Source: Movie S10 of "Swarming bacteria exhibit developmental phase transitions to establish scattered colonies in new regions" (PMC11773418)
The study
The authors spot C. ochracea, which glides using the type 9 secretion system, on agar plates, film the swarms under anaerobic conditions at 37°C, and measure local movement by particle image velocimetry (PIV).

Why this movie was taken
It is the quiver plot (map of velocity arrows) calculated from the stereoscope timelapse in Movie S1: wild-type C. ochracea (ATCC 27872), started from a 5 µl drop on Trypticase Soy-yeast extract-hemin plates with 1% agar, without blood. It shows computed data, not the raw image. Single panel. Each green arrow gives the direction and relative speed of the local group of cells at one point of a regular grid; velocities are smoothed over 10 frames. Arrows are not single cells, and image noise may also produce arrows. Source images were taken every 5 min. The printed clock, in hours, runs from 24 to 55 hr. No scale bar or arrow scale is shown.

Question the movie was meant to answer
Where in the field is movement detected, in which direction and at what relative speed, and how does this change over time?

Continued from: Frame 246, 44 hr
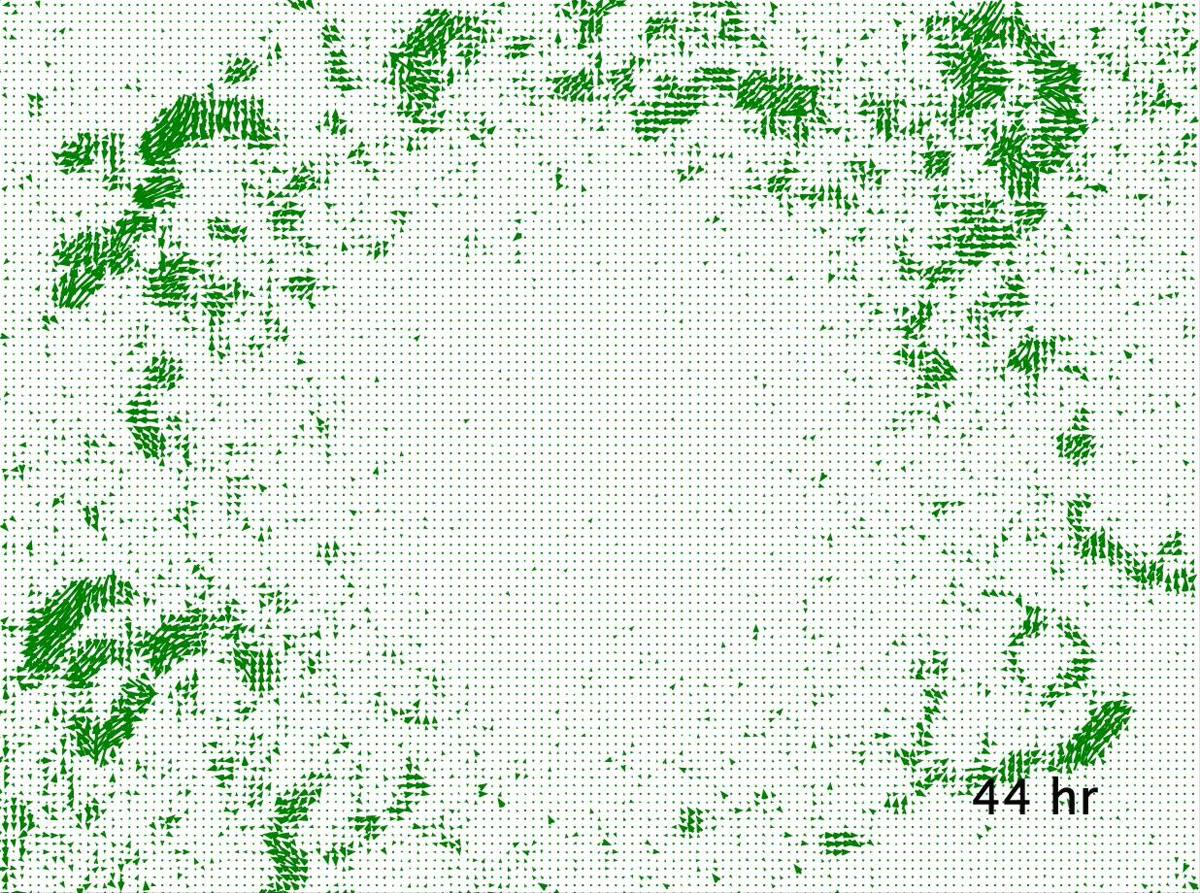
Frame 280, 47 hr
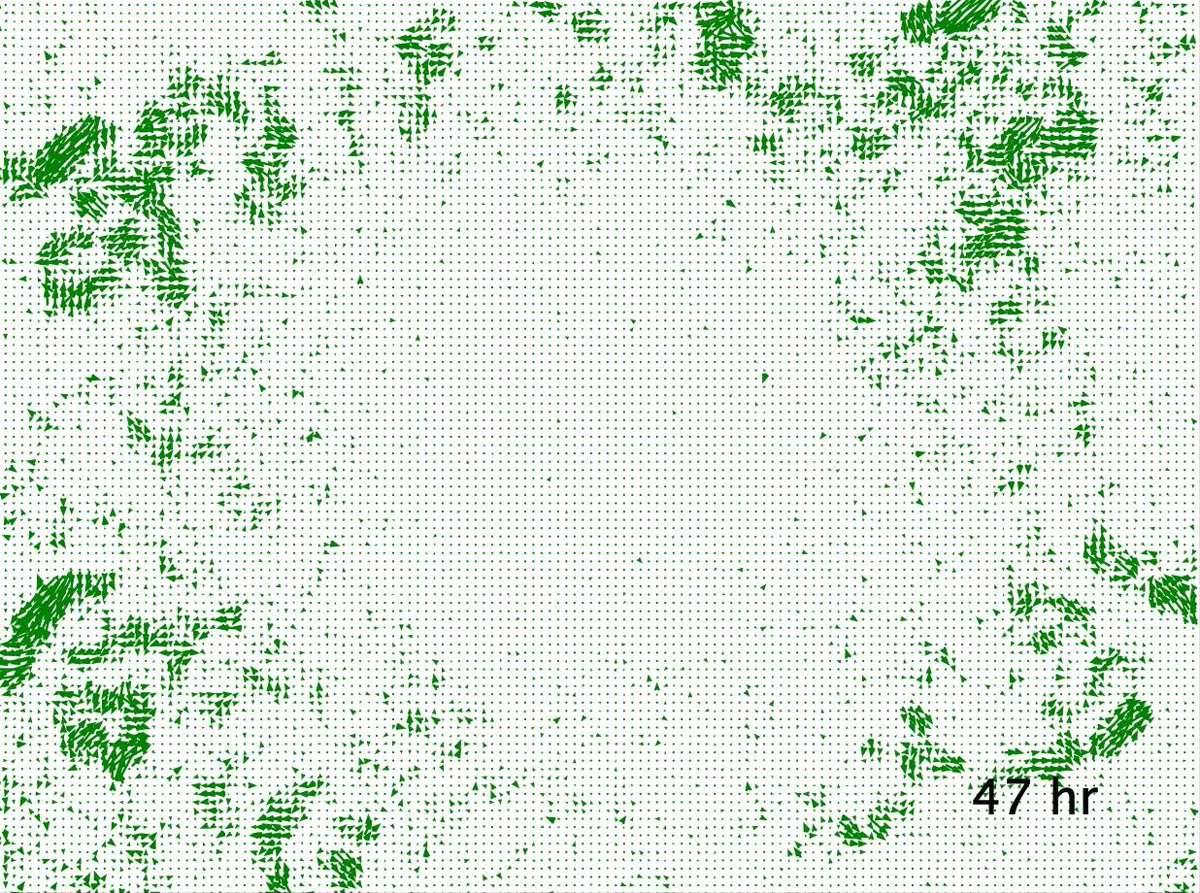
Moving strands and widening loops are approaching the limits of view, while stopped cells thicken into clumps behind them. At the upper left, a patch outside the arch builds into a dense band that shifts outward to the field edge; in the raw images it is an advancing arc. The outgrowth below opens into a ring around a quiet centre, with arrows mostly across the ring. The raw images show a loop whose lower wall advances, with a small bright clump inside it. The lower-right ring widens and breaks into loose arcs behind the strand's outer tip, and at the lower left the second strand has closed into a loop whose inner wall still moves out. Loops therefore grow by their walls travelling outward.

The left-flank crescent briefly strengthened at its lower end, then faded. The upper-right strand's outer curve thins and breaks while patches near its base regain speed. The large clumps there barely shift in the raw images, so the renewed motion probably belongs to thin strands between them. Since several strands now reach the field edge, where lighting also falls off, lost motion may mean that cells have left view rather than stopped.

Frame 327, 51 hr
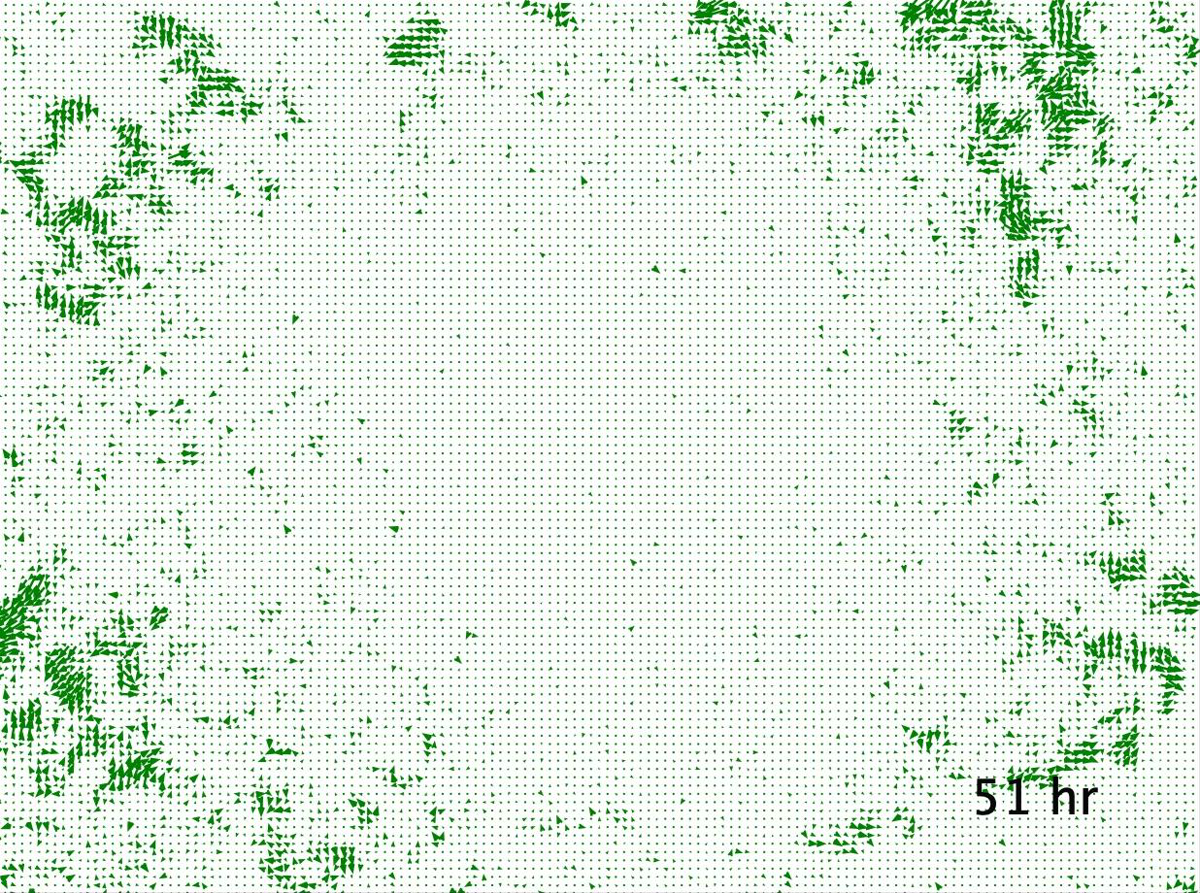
The swarm is losing its fastest visible strands, and the remaining motion breaks into slower, weaker groups; dense motion now covers less than half the area it did at 47 hr. At the upper left, the dense outer band shortens at the field edge while patches inside it link up as a loose ring. The lower-left outer strand also slides to the edge and shrinks, so at least part of the loss is cells leaving view.

Much of the swarm behind is coming to rest in place. In the raw images the old strands and loops persist as chains of bright clumps that hold their positions and thicken, probably as cells multiply or pile up. In the older upper-left ring, motion spread across the quiet centre before fading, as small strands moved within it.

At the lower right, the strand's tip curls along the margin into a hook, then the outer arch strengthens as its lower side weakens. In the upper-right group, patches near the base shift outward and join a column. Weak motion thins along both flanks. The earlier clockwise drift is no longer evident, as clumps and small loops move in mixed directions.

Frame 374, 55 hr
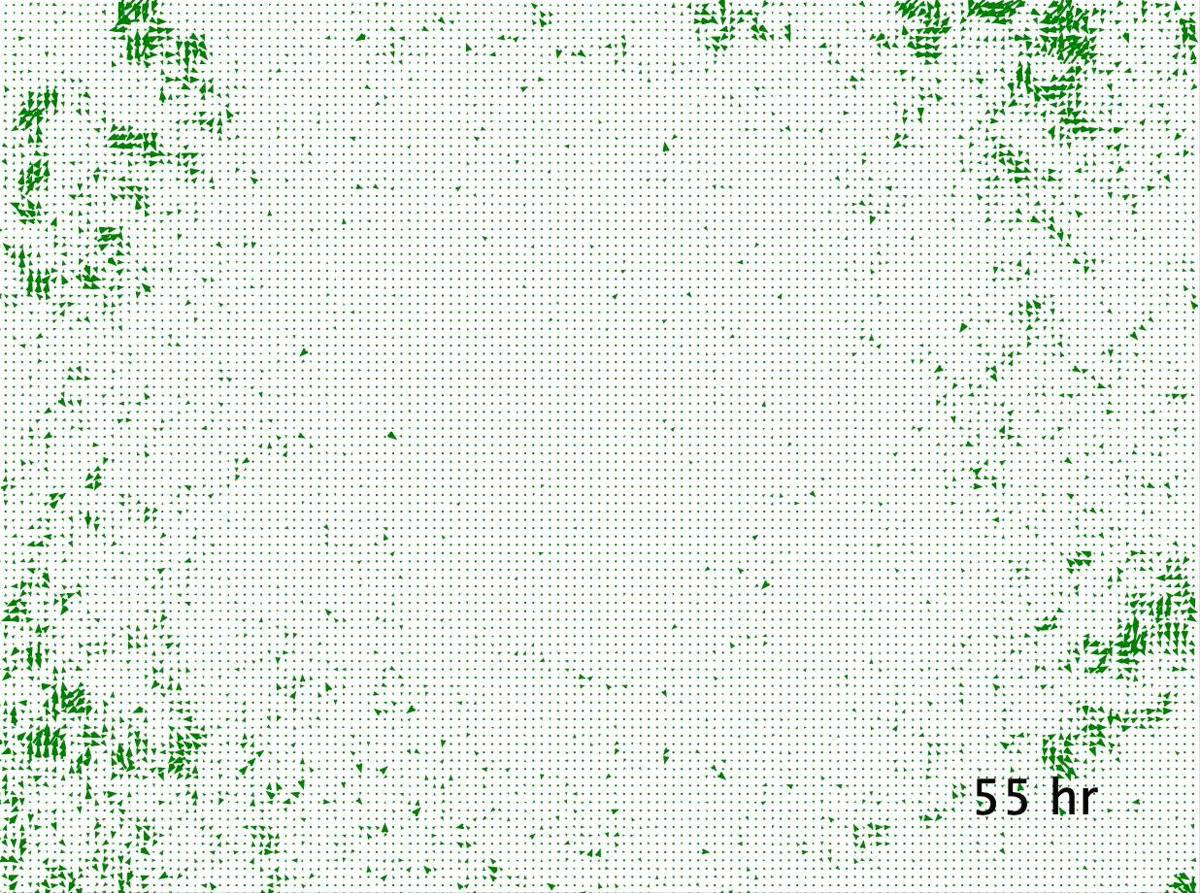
The swarm's visible motion keeps draining away, so the last active cells lie close to the field edge; dense motion now covers about a third of the area it did at 51 hr. In the upper-right group, patches near the base briefly rejoin the column, then fade from the inner end outward, leaving the longest remaining arrows at the outer end. The group above the colony's left half disappears early. In the raw images most of the former strands and loops are now a network of bright, stationary clumps, so motion has been lost where cells are still plainly present. Crowding, sticking or nutrient depletion could stop them; strands leaving view add to the loss.

At the lower left, motion gathers into a band, then breaks into short-arrowed patches. The older upper-left ring keeps its outer limb while its interior thins.

Gliding has probably not stopped everywhere: the lower-right arch collapses into a chain of patches that widens near the edge, and a weaker arc reappears below it. The colony's centre stays still, with its texture unchanged in place.

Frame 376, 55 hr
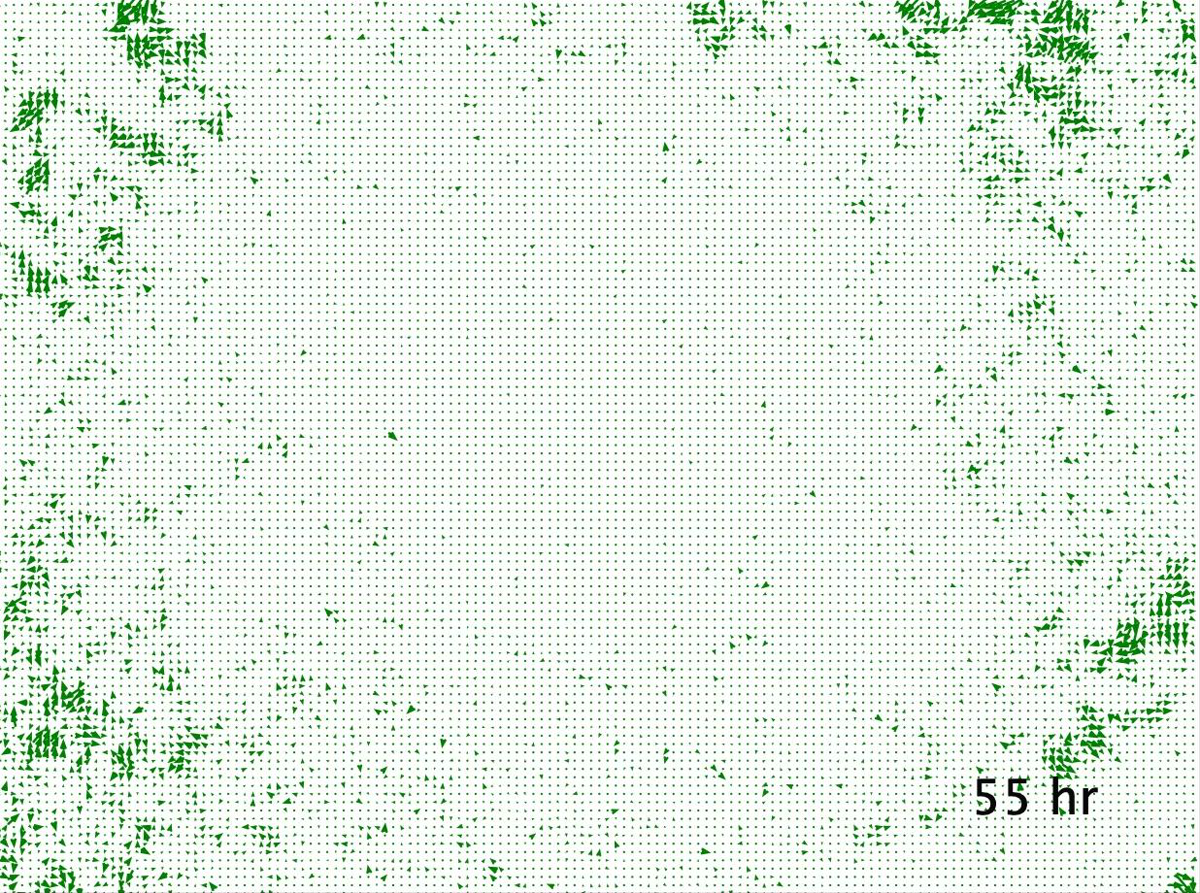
The swarm's pattern of movement does not visibly change within this last stretch of the record. Small groups of cells remain active toward the outer corners: the upper-right group keeps its outer end, the lower-right patches stay in place, and the upper-left and lower-left groups differ only by small gains and losses. These velocity maps share much of the same 10-frame smoothing window, so such differences do not show cells speeding up or stopping.

The surviving activity shows that the swarm has not stalled as a whole by 55 hr. It leaves a broad interior with almost no motion, although the raw images show that interior filled with the colony and with clumps marking former strands and loops. Cells there are present but no longer travelling in groups, while a few groups near the limits of view still move. Crowding, sticking or falling nutrients could each explain the stop, and the map cannot tell them apart.

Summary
*C. ochracea* spreads here in two ways. From 24 hr the colony body widens outward all round, probably pushed by growth: its diameter grows about 1.4% per hour at first, the moving zone shrinks toward the edge, and the body is nearly still by 34–37 hr. Outside it, cells form thin strands and small loops, visible in the raw images of this swarm (Movie S1) beneath the dense arrow groups. From about 28 hr the strands lengthen and sweep broadside, the longest at about 2% of the colony's diameter per hour, several times faster than the margin; this is probably type 9-linked gliding. Between 30 and 40 hr groups on every side drift outward and clockwise as displayed. Strands stop from the inner end outward (36–40 hr) and thicken into stationary clumps, while loops widen by their walls moving outward (27–30 and 44–47 hr). From 47 to 55 hr strands leave the field and motion behind them fades, leaving small active groups near the corners. The quiet interior is full of cells that are no longer travelling.

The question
The movie answers this largely, once read with the raw images. Where and when: motion passes from a continuous rim (24 hr) to strands and loops outside it (26–47 hr) and to remnants near the field limits (55 hr). Direction: the vertical axis is inverted, so the rim moves outward everywhere and arrows that seem to run along diagonal strands really point across them. Moving groups go mainly outward, with a clockwise bias that is clearest at 30–40 hr and gone by 47–51 hr. Relative speed: strands far exceed the rim, and dense motion covers about 7% of the field at 42 hr but under 1% at 55 hr. No arrow scale is given, motion along a uniform strand is almost invisible to PIV, the 10-frame smoothing blurs short events, and late losses include cells leaving view.

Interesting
1. Strands on all sides sweep clockwise as displayed (about 75% of moving points at 32–39 hr), and the one long strand on the left of a second swarm (Movie S2) drifts the same way. A turning bias of gliding cells could cause this; *C. gingivalis* and *Flavobacterium* swarms circulate counterclockwise (PMC9127263), but image mirroring, viewing side and the difference between strand and cell motion prevent a direct comparison. I am confident of the bias, not its cause. Record plate orientation and track labelled cells in strands.

2. Strands stop from the inner end outward and then thicken in place (upper right, 36–40 hr). Cells may crowd, stick or run out of nutrients behind a moving outer part. I am confident of the order. Comparing thickness, nutrients and a gliding-deficient mutant with matched growth would separate the causes.

3. Quiet middles with moving edges are mostly loops of cells whose walls move apart (right flank, 27–28 hr; lower right, 44–47 hr). I am fairly confident that they widen; whether cells also circulate along the wall is unknown. High-magnification tracking in a loop wall would tell.

